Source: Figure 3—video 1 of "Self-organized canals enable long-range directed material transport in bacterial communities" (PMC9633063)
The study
The authors grow P. aeruginosa PA14 colonies on soft (0.5%) agar plates and ask whether and how material is moved around inside a bacterial colony, and what part secreted biosurfactants (rhamnolipids) and surface tension play.

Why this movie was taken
It is a close view of the colony interior at an early stage, in a region chosen for its even cell density. The strain is PA14 flgK::Tn5, which lacks flagellar motility but keeps type IV pili, so the cells cannot swim. It is a single-panel, greyscale phase-contrast movie with no fluorescent marker shown; the fine bright and dark grain is the texture of the dense cell layer. The authors used such image sequences to measure local velocity by particle image velocimetry. Methods give a 20x objective for this type of recording. The printed clock runs from 0.00 to 9.90 s over 95 frames, about 0.1 s apart. Scale bar 100 µm; the field is about 390 µm wide.

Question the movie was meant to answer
Do the cells in this region move collectively, and how are speed and direction of movement distributed across the field and over time?

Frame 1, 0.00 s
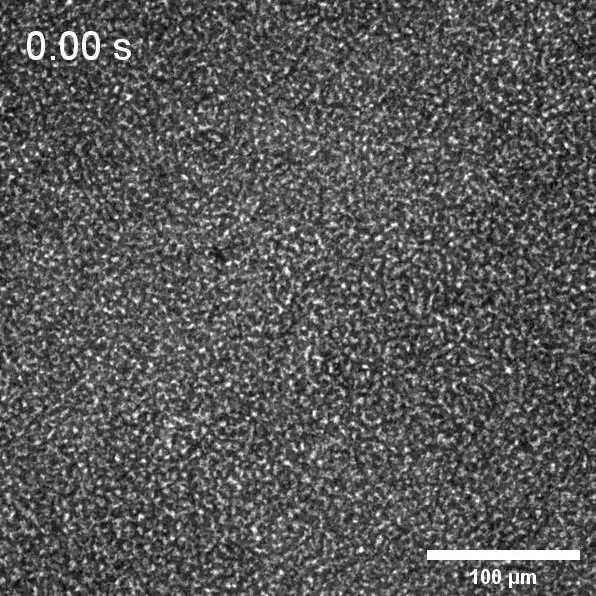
The system is a young *P. aeruginosa* colony on soft agar: rod-shaped cells a few micrometres long, packed in a thin wet layer with the fluid and polymers they secrete. FlgK joins the flagellar filament to its hook, so this mutant cannot swim. It still has type IV pili, which extend, attach and retract to drag cells over surfaces, in other work typically at about a micrometre per second or less. The cells can also release rhamnolipids, surfactants that lower surface tension; uneven surface tension, or a pressure difference within the layer, could push fluid and carry cells passively. Growth takes tens of minutes per division and should add little over 10 s, so the movie can test whether neighbouring cells travel together, and whether they go faster than pili would allow.

At the start, the cells form a continuous, nearly uniform layer. The fine phase-contrast grain, close to cell size, fills the whole 390 µm field without a colony edge, open channel, or obvious boundary between dense and sparse regions. No large-scale cell alignment or stream stands out. A still frame cannot reveal velocity, however, and an evenly dense layer could be at rest or already flowing.

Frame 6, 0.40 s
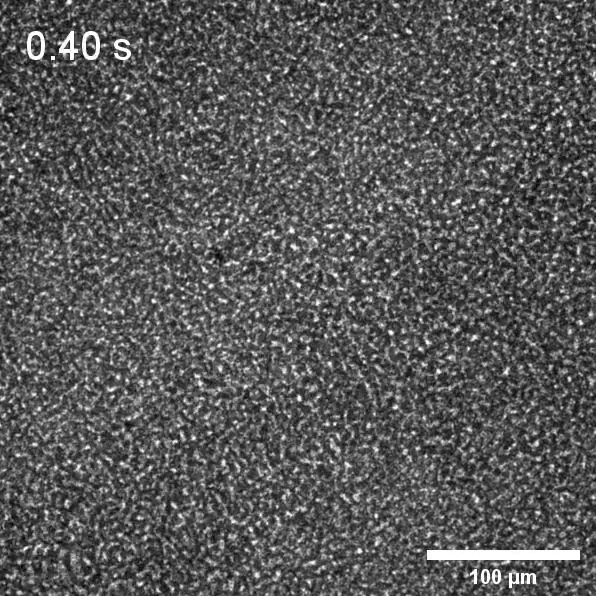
The cells are moving together: a broad stream of them crosses the evenly dense layer from the upper-right corner of the field toward the lower-left. In the first 0.02 s the cells along its middle shift about half a micrometre and keep their arrangement, which gives both a heading and a speed of about 25 µm/s. By 0.1 s they have moved 2 µm or more and partly changed neighbours.

That speed is more than ten times what pilus pulling usually achieves, growth is far slower still, and these cells cannot swim. They are therefore probably carried by moving fluid, perhaps driven by uneven surfactant or by pressure. Tilting or focus changes would not shift neighbouring cells the same way at the same rate.

On both sides the cells are slow, about 2 µm/s or less in the upper-left layer and about 2 µm/s at lower right, so stage drift cannot explain the stream. A dark spot on the upper-left side stays put and may be a fixed object outside the moving layer. Density is even, so the stream has no visible channel.

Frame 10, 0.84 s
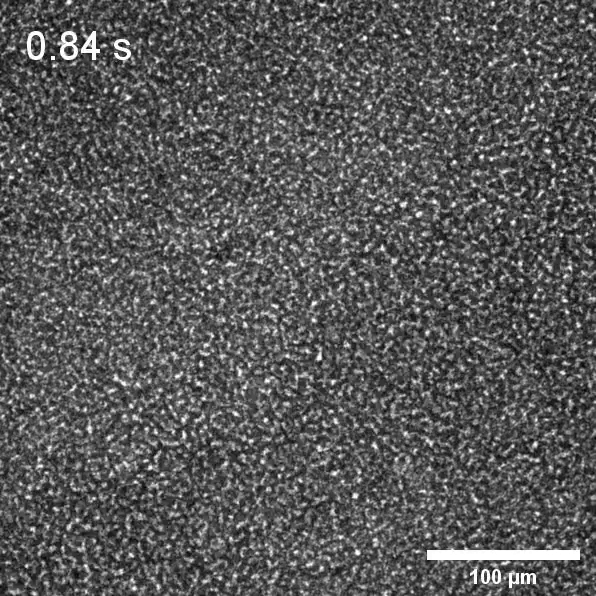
The stream keeps running, so this is sustained transport rather than a brief jolt. Cells along its middle still travel at about 20-26 µm/s on the same diagonal heading, and the speed falls smoothly to either side: about 10 µm/s some 55 µm from the midline, then a few micrometres per second or less on both flanks. The slow flanks creep the same way as the stream, so the cells show no return current or swirl here.

Slow and fast cells look equally dense, with no gap, wall or open channel between them, so local packing alone does not visibly set who moves. A smooth bell-shaped profile suits a continuous, fluid-like colony in which the moving band drags its neighbours along. Cells at the agar, or held by polymer, would add drag everywhere. The driving force, whether uneven surfactant or pressure, is not visible here.

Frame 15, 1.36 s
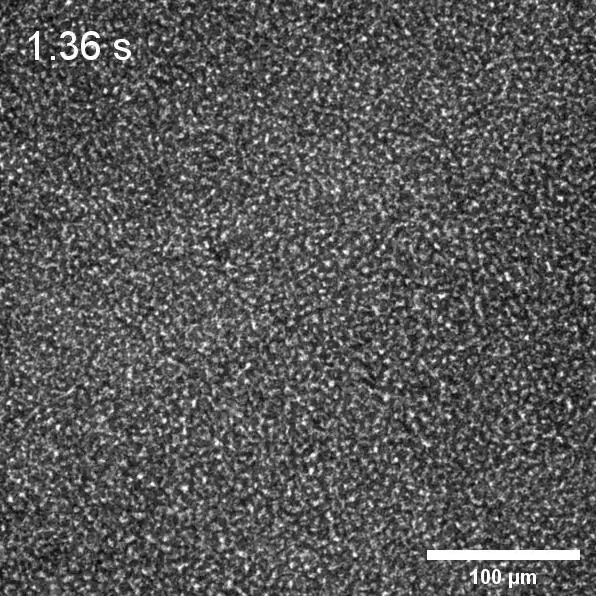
The colony now behaves as a sheared fluid with one direction of travel. Through 1.36 s the middle of the stream carries cells at about 20-25 µm/s. Cells beside the dark spot on the upper-left flank move at about 2 µm/s, those far toward the upper-left corner at under 1 µm/s, and those on the opposite flank at 2-3 µm/s. All of them go downstream. A difference of more than tenfold within a couple of hundred micrometres of evenly dense colony means that cells continually slide past their neighbours.

At those flank speeds pilus twitching could in principle be enough, but twitching cells would not all be expected to match the stream's heading. More likely, the stream drags the flanks through the fluid and polymer between the cells. If the slow cells were firmly stuck to the agar while others passed above, they should not creep at all.

The flow does not ease: cells farther down the stream travel as fast as those in its middle.

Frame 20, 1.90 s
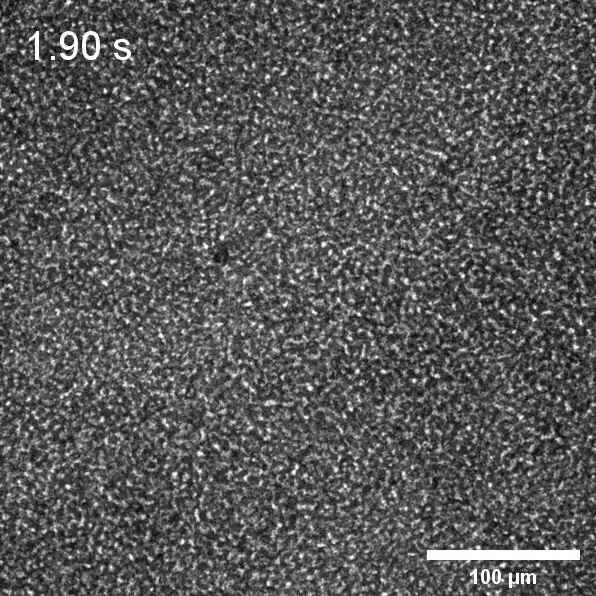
The stream has now run for almost 2 s without easing. At more than 20 µm/s, cells in its middle have been carried about 40 µm, some twenty cell lengths, while the slow cells on the upper-left side have moved only one to a few micrometres.

Cells enter the field at one end of the stream and leave at the other at similar speed, and the layer shows no thinning or pile-up. The stream is therefore close to steady over the field, as in a carried suspension whose cells are replaced from upstream as fast as they leave. Such a supply must come from outside the field, probably from farther inside the colony, though this view cannot show the source.

The dark spot stays in place while neighbouring cells creep past it at about 2-3 µm/s, which supports its being fixed and outside the moving cells. The driving force remains unresolved.

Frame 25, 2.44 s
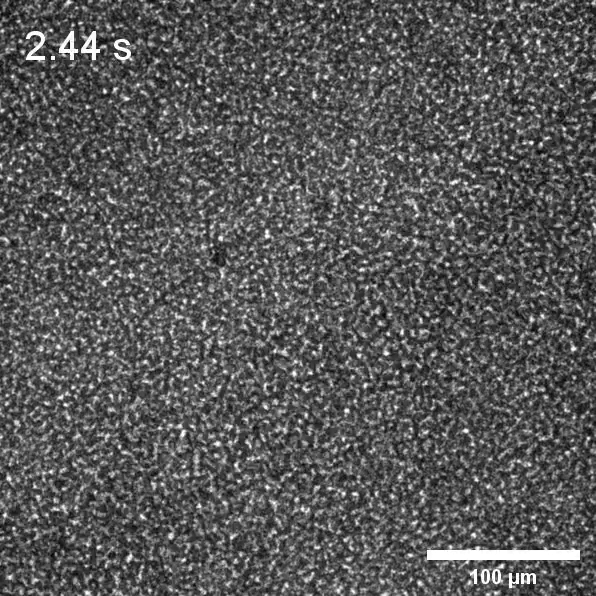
The flow continues through 2.44 s, and its persistence says something about the drive. In water about 10 µm deep, viscosity should stop motion in well under a millisecond, and faster still in polymer-rich colony fluid, so something must keep pushing the cells. A gradient in secreted rhamnolipid is a good candidate. In other work both surface-tension gradients and osmotically drawn water that raises pressure have been proposed to move *P. aeruginosa* swarms (PMC10327653).

The cells show no slowing or surge: those in the middle of the stream keep about 20-25 µm/s on the same heading. Near the dark spot, bright points keep their arrangement over the whole 0.54 s while shifting together by 1-1.5 µm downstream. This is real creep of the flank cells, not stage drift, because the spot itself stays. Cell density remains even, so transport still causes no visible local depletion or build-up.

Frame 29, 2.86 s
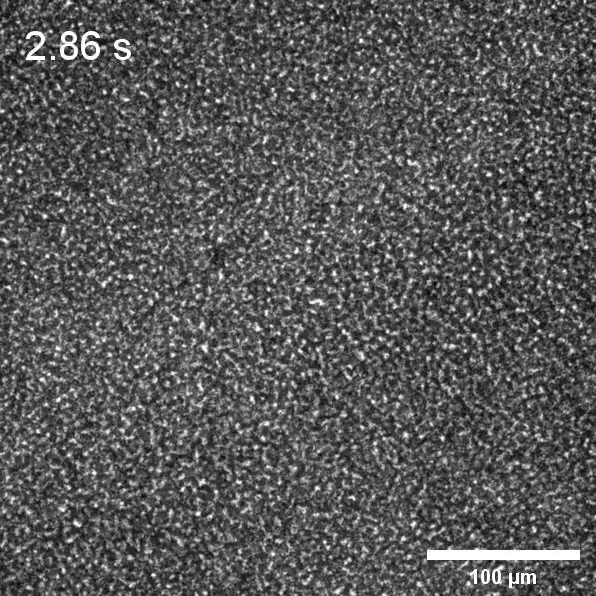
The flow continues, and the cells around the dark spot lie on its slow shoulder rather than in the stream. Beside the spot, cells creep at 2-3 µm/s, slow enough for single bright cells to be followed through the 0.42 s. Farther toward the stream the pace rises steeply, to more than 20 µm/s in the middle, where no cell keeps its neighbours for long. All of them head the same way.

Speed therefore depends on where a cell sits across the stream, and a separate agar-bound population is not needed to explain the slow ones. Type IV pili and Pel, a main structural polysaccharide of PA14 biofilms in other work (PMC3029257), could still slow the flanks by adding drag or by linking cells, though neither is visible here.

The spot holds its place while cells move past it. Density stays even, and the driving force remains unresolved.

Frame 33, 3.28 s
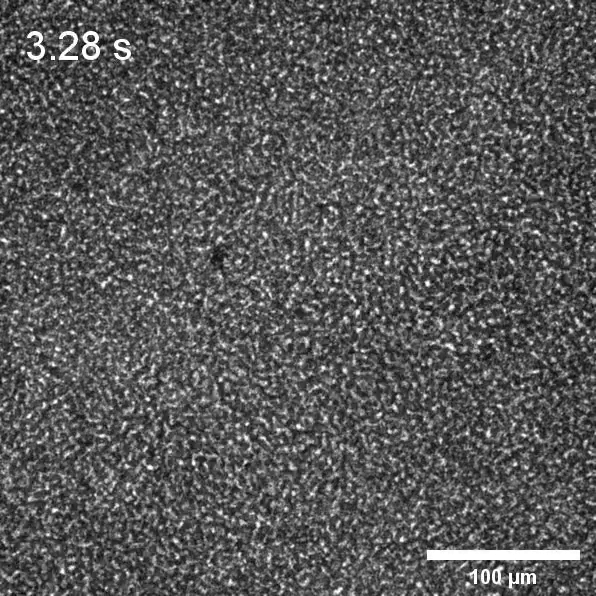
The flow continues through 3.28 s with cells in its middle at about 20-22 µm/s. The slow shoulder is not a fixed population: some bright points between the dark spot and the stream, recognisable at 2.96 s, can no longer be matched by 3.28 s. Shear alone accounts for this. On the shoulder, speed climbs from a few to about ten micrometres per second over some 40 µm, so neighbouring cells slide apart by a few micrometres in a few tenths of a second and the local pattern dissolves. Cells need not lodge on matrix and then be swept off.

Farther from the stream, where the speed changes little between neighbours, the arrangement drifts downstream almost intact at about 1 µm/s. The edge of the stream is thus the place where cells most readily exchange neighbours.

The dark spot becomes sharper at the same site. Density stays even, and the driving force remains unresolved.

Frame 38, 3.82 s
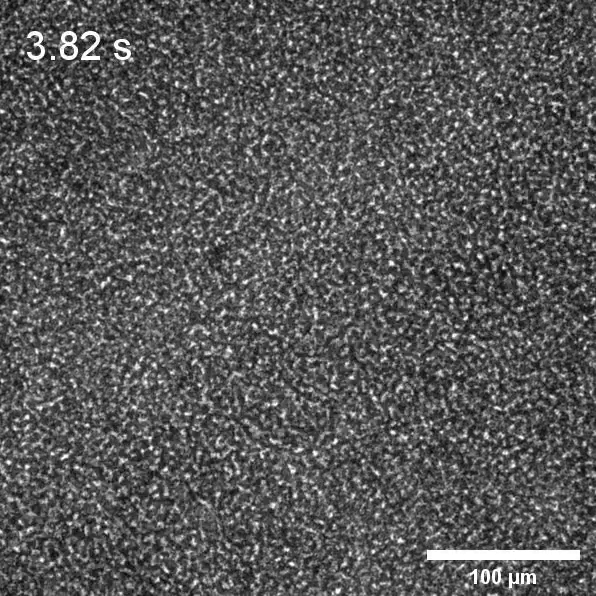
Flow continues with the same profile, the middle at about 17-25 µm/s. Over 0.54 s the bright points around the dark spot keep their arrangement while moving about 1.4 µm downstream, so these cells creep rather than stand still.

The spot fades progressively over several frames without moving. Cells beside it travel at 2-3 µm/s, so one cell needs about a second to pass over a spot a few micrometres wide. Slow fading is what such creeping cover should produce, whereas fast stream cells would make the spot flicker. A local change in layer thickness could also dim it. Nearby points remain sharp, which argues against a large focus shift.

Cell density stays even and the shared heading is unchanged. The driving force is not visible.

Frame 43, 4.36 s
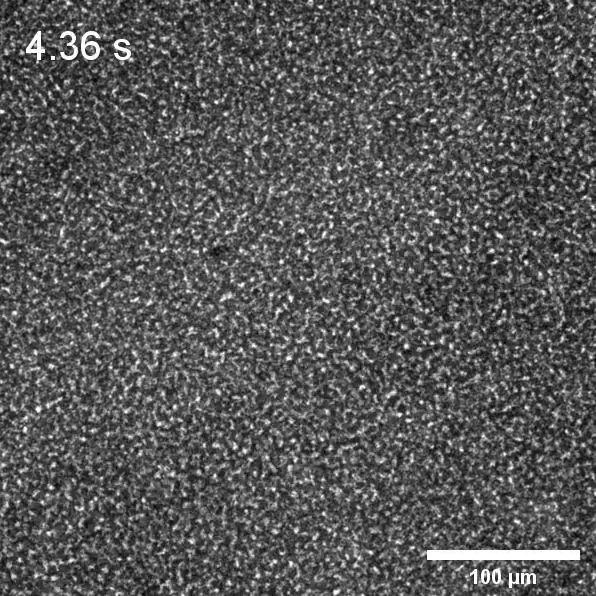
The flow continues, and slow cells line the whole of both flanks, not an isolated patch. On the upper-left flank cells far from the stream creep at about 1 µm/s, and on the opposite flank at about 2.5 µm/s. The two slow regions are separated by a diagonal band about 110 µm wide in which cells exceed 10 µm/s, reaching about 23-26 µm/s. A short bright streak well down the left side belongs to the slow flank; it lies beside the stream, whose path slants past it.

The flanks are unequal: at the same distance from the midline, cells on the side away from the dark spot are roughly twice as fast. The drag or the drive probably differs between the two sides, for example through a small difference in layer thickness.

The dark spot becomes somewhat clearer in place, with its neighbours still creeping past. Cell density stays even, and the driving force remains unresolved.

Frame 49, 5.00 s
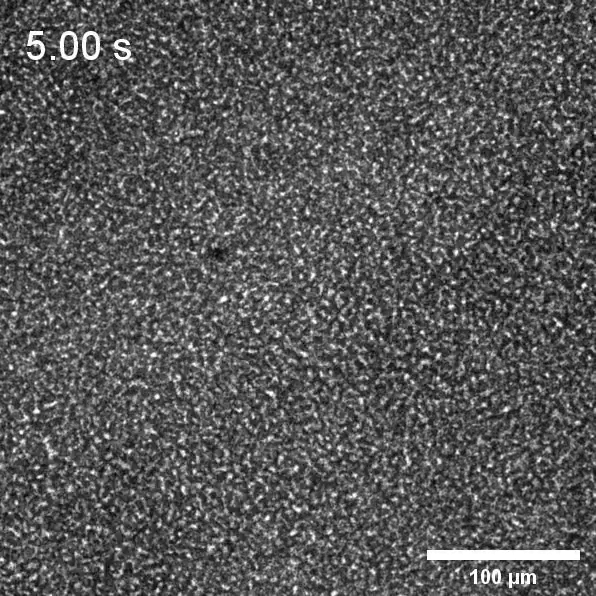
The stream still carries its cells with no pause or surge, at about 22-25 µm/s along the middle. Brownian jostling cannot explain this, since a non-swimming bacterium in water diffuses only about 0.3 µm in 0.1 s, and less in a crowd, and would not keep a common heading. At this speed the stream moves a cell 100 µm in about four seconds, a trip that diffusion would stretch to hours. It could therefore deliver cells and large secreted particles along the colony, while spreading them sideways much less, because the flow runs almost straight.

The slow flanks persist: cells beside the dark spot creep about 1.6 µm downstream between 4.36 and 5.00 s, and those at upper left about half a micrometre. The spot itself grows more distinct in the same place, probably as the cells creeping over it change. Density stays even, and the driving force remains unresolved.

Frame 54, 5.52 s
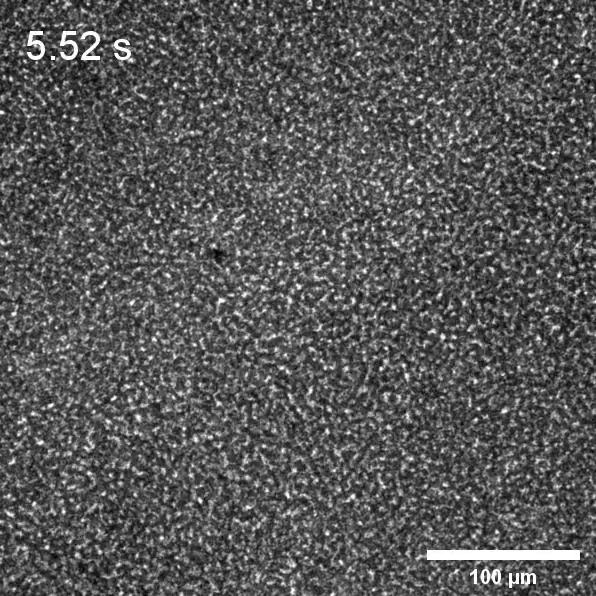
The flow continues, and the change from fast to slow cells can be placed. Moving out from the midline, the pace stays above 10 µm/s for about 55 µm. On the dark-spot side it then drops to about 3 µm/s by 100 µm. A bright cell-sized point about 30 µm below the spot lies on this shoulder; it creeps only 1-2 µm over 0.52 s.

Beyond the fast band, speed falls to roughly a third with every 35-40 µm. In a wet layer held back by friction with the agar, a moving band can drag its neighbours only over a distance comparable with the layer's effective depth or slip length, so a fall over tens of micrometres is reasonable. It could equally be that the drive itself fades with distance. The slower tail farther out shows that even cells about 150 µm away feel the stream weakly.

The dark spot is at its sharpest, cell density stays even, and the driving force remains unresolved.

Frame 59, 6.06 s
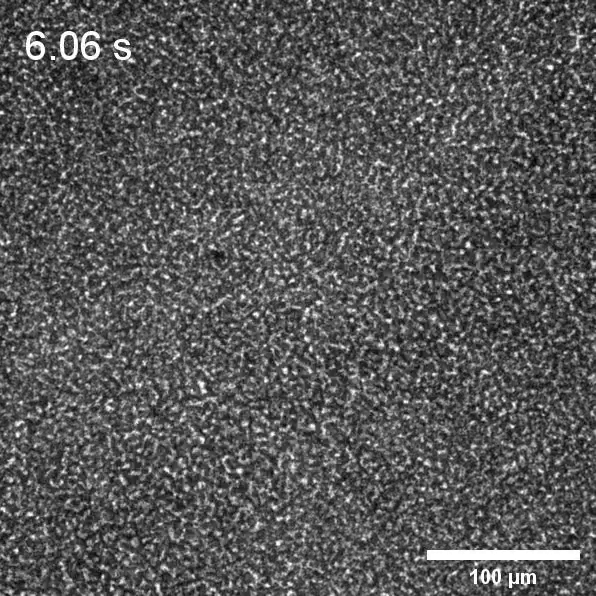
The cells keep flowing at about 23-27 µm/s in the middle, and cells on the shoulder are rearranged as they are carried. Near the upper-right edge, on the stream's shoulder, a bright star-shaped group changes shape while travelling downstream at roughly 8 µm/s. It is therefore no evidence of a slow region there; it is a cluster being sheared and carried at the local pace.

The bright point about 30 µm below the dark spot creeps downstream at about 4 µm/s, and from 5.84 s an oblique streak roughly 10 µm long lies near its place. That is longer than one typical cell, so it is probably a few rods lying end to end, or unrelated cells coming into focus. Its slant is close to the stream's heading, as shear would favour, but one streak is too little to show alignment.

The spot begins to fade in place. Cell density stays even, and the driving force remains unresolved.

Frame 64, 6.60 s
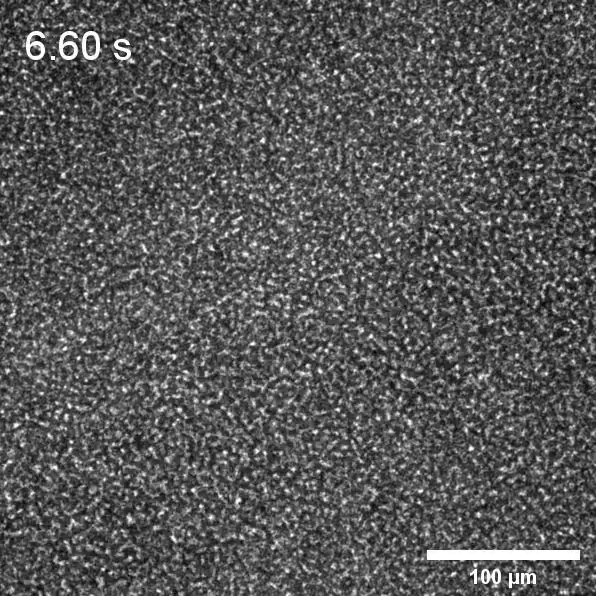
The flow continues, and cells at one place in the stream do not all travel at one speed. Over 0.1 s the group pattern in the middle moves about 2.4 µm downstream but also smears along the stream, and hardly at all across it. Cells there probably span from about 10 to nearly 40 µm/s. This is what layers sliding over one another would give, with cells near the agar slowed and cells near the free surface faster. Tumbling, or cells moving in and out of focus, would smear the pattern in all directions. Speed differences along the stream's own length could also contribute.

Some clusters can therefore lag behind their surroundings without having stopped, and brief matches to a bright point need not mean lodged cells.

On the upper-left flank the arrangement is kept, creeping at about 1 µm/s far out and 3 µm/s beside the dark spot, which fades. The star-shaped group at upper right loses its shape by 6.60 s as it is carried on. Density stays even, and the driving force remains unresolved.

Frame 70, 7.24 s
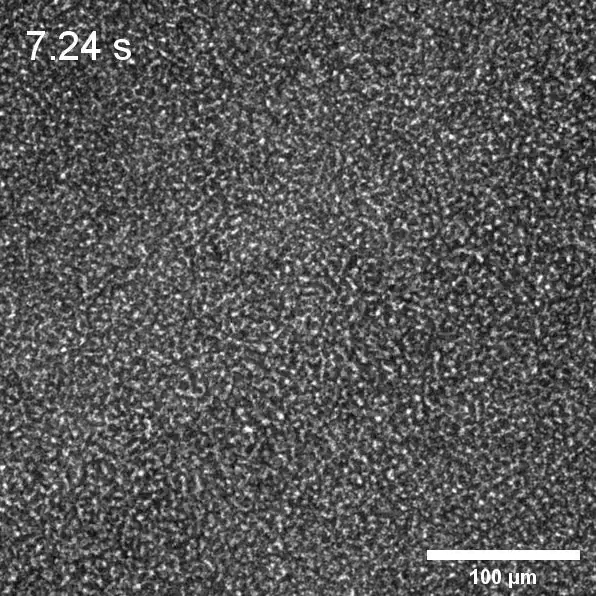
The stream carries on to 7.24 s at about 20-22 µm/s in the middle, with slow cells on both flanks. Bright clusters below and right of centre can be followed for some tenths of a second because they lie on the stream's far shoulder or flank, where cells travel at a few micrometres per second. They are not slow cells lodged in the fast band.

On the steepest part of the shoulder, speed changes by about 6 µm/s over 20 µm. Such shear turns a rod by roughly 10° per second on average, and by up to about 20° when it lies across the flow, so a cell would need several seconds there to turn along the stream. Strong alignment is therefore not expected from this horizontal shear within half a second, though shear between layers could act faster. The row of bright cells below the dark spot may be chance or cells entering focus.

The dark spot becomes slightly clearer in place. A bright point about 20 µm to its right remains recognisable, which favours slow cells creeping across the spot over a broad focus change. Density stays even; the driving force remains unresolved.

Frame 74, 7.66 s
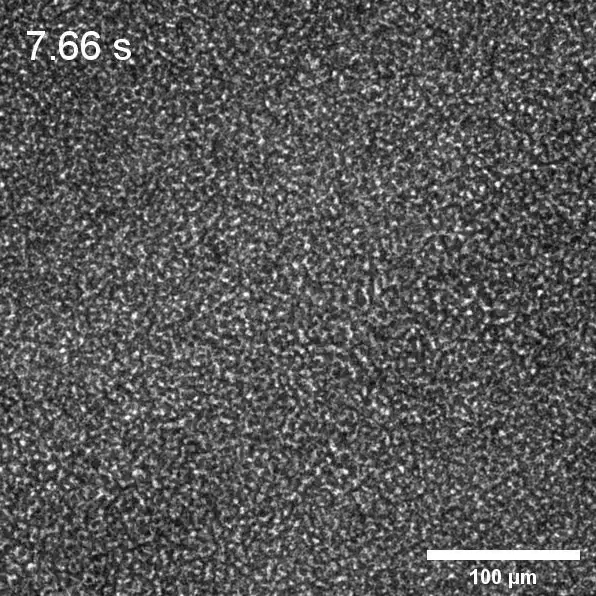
The cells are still flowing, and the pattern of fast and slow bands stays tied to place rather than travelling with the cells. Cells in the middle of the stream have been carried about 170 µm since the start, and have been replaced by others that run at the same 20-25 µm/s on the same line. In dense swarms of swimming bacteria, swirls usually rearrange within about a second. This persistence instead suits non-swimming cells carried by an external flow, with local drive and drag setting their speed.

Upper-left points move only about 0.4 µm between 7.24 and 7.66 s, and those beside the dark spot about 1.1 µm. A bright point well down the left side matches at both ends because it, too, lies on the slow flank. A bright cell pair right of the lower centre holds only briefly, as expected on a shoulder where neighbours slide apart.

Density stays even, and the driving force remains unresolved.

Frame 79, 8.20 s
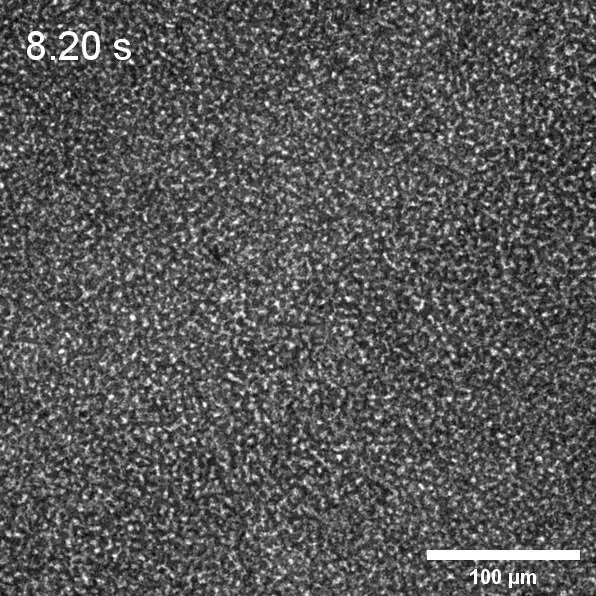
The flow goes on, and the cells well down the left side belong to the same creeping flank as those at upper left. Bright, cell-sized points there move downstream by about 1.5 µm between 7.66 and 8.20 s, nearly 3 µm/s, on the heading of the stream. Points farther from the stream move at about 1 µm/s. The slow flank therefore borders the stream along its whole visible length, and its cells are being carried too.

For the colony, such flow would matter most for things that diffuse poorly. A small quorum-sensing signal in water diffuses about 100 µm in roughly ten seconds. The stream carries its contents that far in about four, so it could outpace even small signals over that distance, and the advantage grows with length. For cells and membrane vesicles, carriage would dominate.

The dark spot stays faint in place, density stays even, and the driving force remains unresolved.

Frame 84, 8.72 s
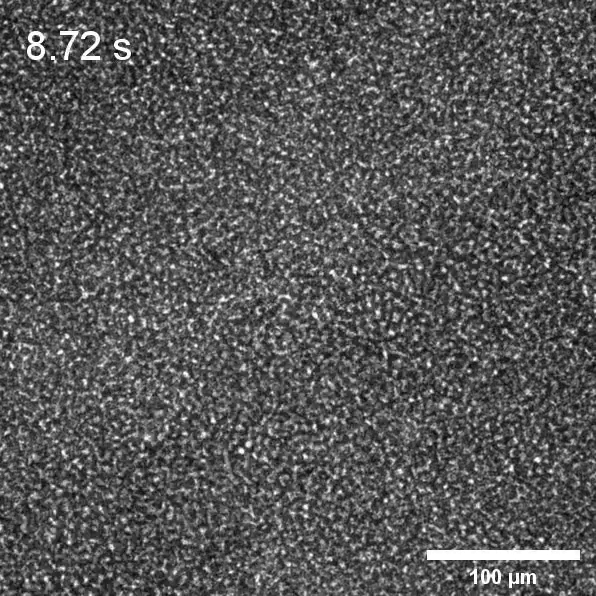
The flow continues, and the slow cells along its upper-left border creep with it rather than hold on. Bright points well down the left side and the faint row below the dark spot keep their arrangement from 8.20 to 8.72 s while moving about 1.5 µm downstream. A bright cluster nearer the stream holds together for only about 0.1 s, as the steeper shear there would predict.

Holding on would cost a cell little. In water, even the stream's 25 µm/s pulls on a bacterium with only about 0.5 pN, while pilus-dependent adhesion of *P. aeruginosa* to a probe has been measured at about 200 pN (PMC8806160). If pili or matrix tied these flank cells firmly to the agar they should not move at all. Their common creep suggests that they are suspended in slow fluid, or linked to one another more than to the agar, or that their attachments slip. Only cells hidden below the moving ones could still be anchored.

Density stays even, and the driving force remains unresolved.

